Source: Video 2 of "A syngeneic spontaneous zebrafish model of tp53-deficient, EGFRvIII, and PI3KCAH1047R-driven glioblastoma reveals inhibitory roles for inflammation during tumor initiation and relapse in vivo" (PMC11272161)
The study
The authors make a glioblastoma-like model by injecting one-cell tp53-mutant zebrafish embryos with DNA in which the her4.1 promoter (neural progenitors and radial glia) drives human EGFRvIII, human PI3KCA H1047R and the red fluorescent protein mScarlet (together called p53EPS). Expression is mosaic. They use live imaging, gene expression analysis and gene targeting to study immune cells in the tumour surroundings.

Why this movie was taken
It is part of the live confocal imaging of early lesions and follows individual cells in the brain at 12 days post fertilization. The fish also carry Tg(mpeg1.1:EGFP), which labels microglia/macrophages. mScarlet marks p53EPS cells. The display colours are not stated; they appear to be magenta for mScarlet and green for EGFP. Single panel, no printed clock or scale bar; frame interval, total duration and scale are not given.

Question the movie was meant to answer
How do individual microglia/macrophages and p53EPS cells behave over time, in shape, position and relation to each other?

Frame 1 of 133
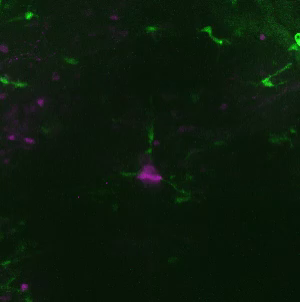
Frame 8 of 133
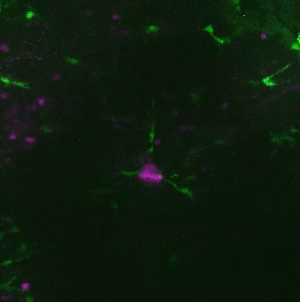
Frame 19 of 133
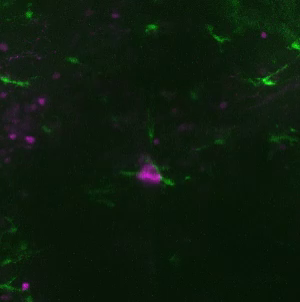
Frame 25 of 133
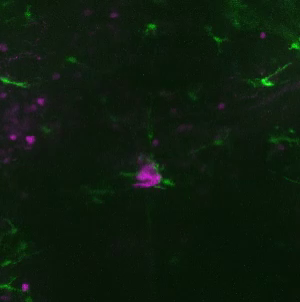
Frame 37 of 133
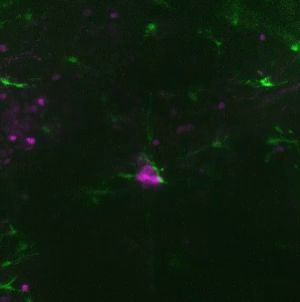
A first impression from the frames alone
An anchored process precedes movement of the cell body onto the mass. Seen: a thin arm already touches the corner in frame 1. The tip stays there while the arm straightens and thickens, and the trailing body shortens toward the mass by frame 19. Established: microglia usually extend and retract processes while the body stays put; body movement is a stronger response. Inference: contact may be the step that commits the cell to move, by adhesion at the tip and contraction behind. This would be a contact-first route rather than free migration up a diffusible gradient, though the cue that first brought the tip there was not recorded.

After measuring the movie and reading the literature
Brain immune cell slides along its touching arm
In a young zebrafish brain lesion, one immune cell whose thin arm already appeared to touch the lesion shortened and came to rest on it, but other cells with similar apparent contact did not move in, so touching alone is not shown to decide the move.

The tests that the interpretation needs cannot be run here: volumes, cells before contact, mScarlet-only her4.1 controls, and adhesion or contraction assays. The one available test, whether other contacting cells also move in, came out against it.

The observation itself is real in one cell. A microglia/macrophage lies lower right of the p53EPS mass, its thin arm at the corner from the start. Frames 1-24 hold only four distinct samples. Reach from the corner falls from 36-38 to 16 px by frame 36, and the brightest lump advances stepwise 27 px by frame 36 and 36 px by frame 48. The mScarlet pattern moves 1.6 px or less through frame 24. The arm first becomes continuous without shortening, then shortens. The tip is not fixed: green membrane spreads up the flank from frames 13-18 and is connected with the lump at frame 24; the lump later settles on that flank.

Evidence against a simple reading must stand beside this. The specimen drifts in depth in the same window, as a superficial cell fades and deep cells brighten, so thickening means little. My first check made all neighbours look still, but free tracking shows only 5 of 8 within 2 px; three give 11-22 px, with jumps between lumps that may be drift or real movement. Real body relocation therefore stays the best account, at about 70%, not a certainty.

Contact as the commitment step is weak, about 7%. Of five cells picked by eye with apparent contact, two moved in and three did not. The left arm abuts the mass throughout while drifting slightly away; the upper right process reaches the mass near frame 66 without its body following. In Video 1 one cell follows an advancing arm into the tumour, but another moves its body away as its process takes hold. Contact also predates the recording. A diffusible cue would give the same order, since migrating cells normally extend a process first (established knowledge).

The source paper says only that these cells interact dynamically; Figure 3 shows stills. Nearest known is sensing, adhesion and traction between zebrafish microglia and her4.3+ astrocytic processes after injury, and process contact and wrapping on AKT1+ cells. What is left is a single projected example at a p53EPS mass. Seen: sequence and shape. Untested: touch in depth, adhesion, contraction and cause.

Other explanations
1. Apparent sliding of an oblique cell through a limited depth during axial drift: about 20%. For: opposite brightness changes in superficial and deep cells in the same window; three of eight other cells show 11-22 px apparent lump shifts. Against: arm and distal body are seen together in the first image; five of eight other cells stay within 2 px; a compact body persists on the mass. Published stills are Z-projections and the Methods mention Z-stack compression, but projection is not stated for Video 2.
2. A branch retracts while a body behind or on the mass brightens: about 10%. For: no nuclear marker, irregular far lump at f1, axial drift. Against: the lump advances stepwise.
Two further rivals concern cause, given that the cell moved, and are not exclusive of the best explanation:
3. A soluble cue guides arm and body alike. Fully compatible; not separable from a contact cue here. Sdf1-Cxcr4 and ATP-P2ry12 act in related models.
4. Chance patrol. About 30% of spinal cord microglia in uninjured zebrafish patrol. Not excluded with one cell and no control.

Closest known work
PMC11487088 (opened), nearest for mechanism: zebrafish microglia contact her4.3+ astrocytic processes by sensing, adhesion, traction; 54 such events in 43 cells; laser severing shows tension. Same: process adheres to a radial-glia-type target, then shortens; migrating microglia are also seen. Differs: brain injury, and the target is pulled; here the cell moves onto an oncogenic mass.
PMC5821457 (opened) and PMC6685703 (opened), nearest for setting: microglia extend processes to, stay on and flatten around AKT1+ pre-neoplastic cells, with P2ry12-dependent contacts. No contact-then-body sequence in the passages read.
PMC5124743 (opened): microglia flatten on or transiently touch grafted glioma cells and infiltrate U251 masses.
PMC3001901 (opened): leukocytes and HRAS-transformed skin cells extend protrusions; a leukocyte is occasionally dragged back by a tether formed as it leaves.
PMC9674339 (opened): branch-mediated engulfment, or directed migration when microtubules are lost.
PMC4553390 (opened): spinal microglia patrol and migrate to dying neurons. PMC6855094 (opened): tau neurons make microglial bodies mobile.
Left as new: only one projected example, at a p53EPS mass, of contact spreading before the body arrives.

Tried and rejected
Failed or misplaced first region, redone. 'Other cells move only 2-6 px', from fixed-region centroids, withdrawn after free tracking: 5 of 8 at 2 px or less, three at 11.4, 12.2 and 21.5 px with lump-to-lump jumps. Thickening or brightening as contraction: rejected because of depth drift. Fixed tip: rejected, contact spreads. Contact as sufficient: 3 of 5 hand-picked contacting cells did not move in. Automatic soma tracking of the Video 1 counterexample switches to a neighbour from t29. Speed: no scale or interval. Searches gave no title or abstract with this exact sequence; they do not establish absence.

